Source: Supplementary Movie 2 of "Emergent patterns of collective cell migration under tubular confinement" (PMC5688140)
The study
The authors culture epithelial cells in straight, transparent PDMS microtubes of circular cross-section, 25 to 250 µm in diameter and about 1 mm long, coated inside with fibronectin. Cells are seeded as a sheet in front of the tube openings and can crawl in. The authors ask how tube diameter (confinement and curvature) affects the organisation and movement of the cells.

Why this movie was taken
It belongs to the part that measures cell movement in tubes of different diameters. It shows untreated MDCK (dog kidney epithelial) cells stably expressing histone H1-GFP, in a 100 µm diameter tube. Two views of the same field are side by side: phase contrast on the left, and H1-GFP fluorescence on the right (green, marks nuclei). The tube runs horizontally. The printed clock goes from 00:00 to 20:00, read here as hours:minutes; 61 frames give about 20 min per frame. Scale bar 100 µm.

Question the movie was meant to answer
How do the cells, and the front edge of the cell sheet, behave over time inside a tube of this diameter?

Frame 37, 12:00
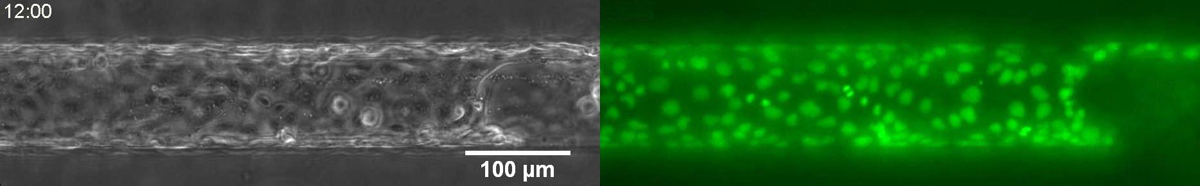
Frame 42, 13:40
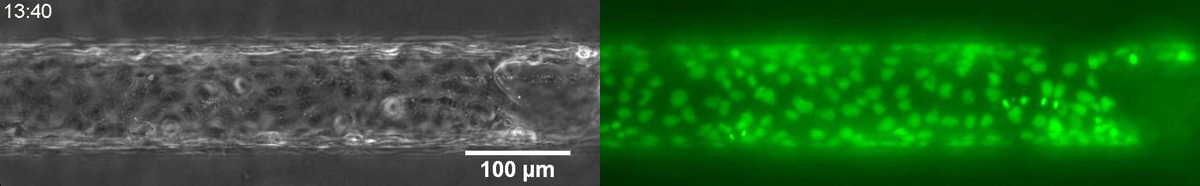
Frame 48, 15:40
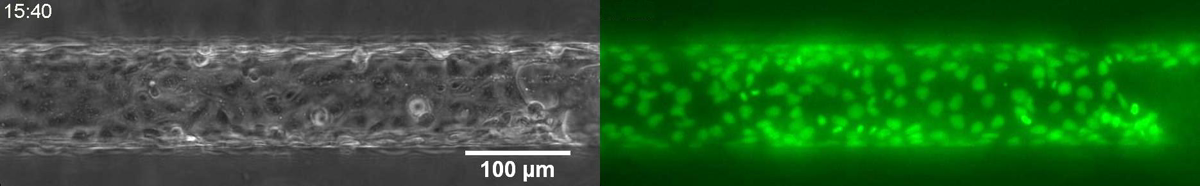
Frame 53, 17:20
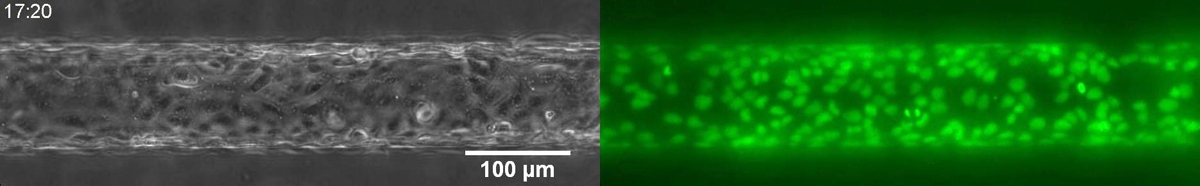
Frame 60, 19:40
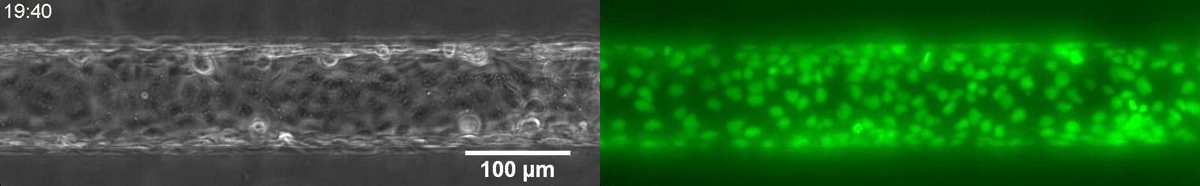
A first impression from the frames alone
The rear nearly stops although its nuclei look sparser than those in the moving middle. Seen: from about 12:00 nuclei far behind the edge hardly move, and some drift backward. Yet from about 15:40 onward the rear looks less densely filled with H1-GFP nuclei than the mid-sheet, which still moves. Inference: simple density-driven jamming, which the notes suggested as crowding, fits poorly. Other possibilities are loss of the pull from the edge, stronger adhesion or junction maturation in older epithelium, rear cells being stretched between a fixed rear and a moving band, or some rear nuclei lying out of focus. The apparent density gradient needs counting because near and far walls overlap.

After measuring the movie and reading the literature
Cell tube's rear stalls without being most crowded
In one kidney-cell tube growing through a microchannel, the cells farthest from the front all but stopped on average and about a third drifted backward, at much the same projected density as when they had moved briskly and, in the last hours, probably sparser than the moving cells ahead.

Said first: the test that would settle this, 3D nuclear counts on one wall in several tubes, cannot be made here, and the other 100 µm movie does not repeat a stalled rear. What follows is one tube.

The stall is secure. Rear velocity fell from about 12 to 0.2 µm/h, similarly in phase contrast, with about one pixel of drift. Tracked rear nuclei averaged 9.9 µm/h at first (0 of 12 backward) and -0.1 at the end (6 of 17 backward); in the middle at the end, 0 of 47 went backward, although 3 of 18 did earlier. Slowing began near 7 h, earlier than stated. A neighbouring zone stalled and restarted, so motion comes in slow pulses.

The sparseness is late and less secure. Up to frame 47 the rear was as dense as the middle or slightly denser. From frame 48 it held 15.2 nuclei per bin against 20.7, lower in 13 of 14 frames. Dimming and blur do not create this, but a narrow strip leaves it non-significant and the strictest threshold reverses one of two comparisons. Near and far walls overlap.

Crowding alone fits poorly but is not excluded. Rear density was nearly the same at 10 µm/h and at standstill, and late speed followed position (rho 0.59), not density (-0.06). Against that reading, over the whole movie speed fell weakly with density (-0.21), density rose away from the edge, and the rear was slightly denser during the early stall. I infer that forward drive reaches only part of the sheet; ageing of contacts, waves and crowding remain alive. The cause is untested.

I also asked whether stretching thins the rear. Two windows match well, but only 4 of 9 have the expected sign, so that link is not supported overall.

The 250 µm movie shows a late slow rear without clear excess density. The paper plots part of this: Fig. 5d shows speed concentrated near the front with slow or negative patches behind, and Fig. 6g reverse waves. Its density plot stops 250 µm from the edge and rises rearward. The nearest opened work, on flat strips, reports zero and occasionally negative velocity far from the front, with a denser rear and speed set by density; expanding sheets show decoupled interiors and density minima. What is left as new is narrow: in one dividing tube, late rear arrest was not at the highest projected density.

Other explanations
1) Density-driven jamming, about 20% as main cause. For: at frames 37-47 the rear was slightly denser (17.4 vs 15.8); over the whole movie speed falls weakly with density (rho -0.21, p 0.02) and density rises away from the edge (rho +0.31); it may have started the stall. Against: about 10% density excess with several-fold slower motion; same rear density at 10 and 0 µm/h; stall continued at lower density.
2) Ageing or maturation of junctions and adhesions, about 20%. For: slowing at near-constant density. Against: nearby zones of similar age stalled and restarted. No markers; not excluded.
3) Velocity waves or reservoir back-pressure as the whole explanation, about 15%. For: pulsatile kymograph, backward nuclei, local recovery. Against: rear does not fully recover within the movie, but 20 h may be too short.
4) Artefact: below 5% for the stall; about 25% for the late density gradient, because wall overlap is unresolved and the strict threshold and narrow strip fail to show it firmly. Vignetting and drift were tested; rear sharpness is not lower (20.0 vs 11.8-13.3).

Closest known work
Nearest: PMC5990758 (opened, passages): MDCK on flat strips, mostly without division; far from the front velocity is zero and occasionally negative, with backward waves. Same: rear arrest and backward motion. Differs: their rear is denser and mean velocity depends on density irrespective of distance; dividing controls move faster at a given density. Left as new: only that, in one dividing tube, late rear arrest is not at the highest projected density.
PMC5688140 (source, opened): velocity localised to the front, reverse waves, density rising rearward to 250 µm; no speed-density test farther back.
PMC7498264 (opened, passages): freely expanding flat MDCK sheets; interior slows and decouples from the edge; small tissues form a local density minimum; history dependence. Differs: flat, millimetre scale, vortex.
PMC6110746 (search summary only): leader territory limited by collective force transmission; a lead, not a test.

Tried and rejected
Stage drift, splicing (one brightness step after frame 1 only), vignetting, loss of dim or blurred nuclei and rear defocus do not account for the stall. First detector missed many visible nuclei and showed little gradient; replaced after overlay inspection. Rejected: that the rear is sparse throughout; that every slow region stays arrested. Withdrawn after re-checking: that stretching explains the sparseness; only 4 of 9 windows have the expected sign. Not possible or not done: single-wall 3D density, regional division counts, junction or adhesion markers, cut reservoir.

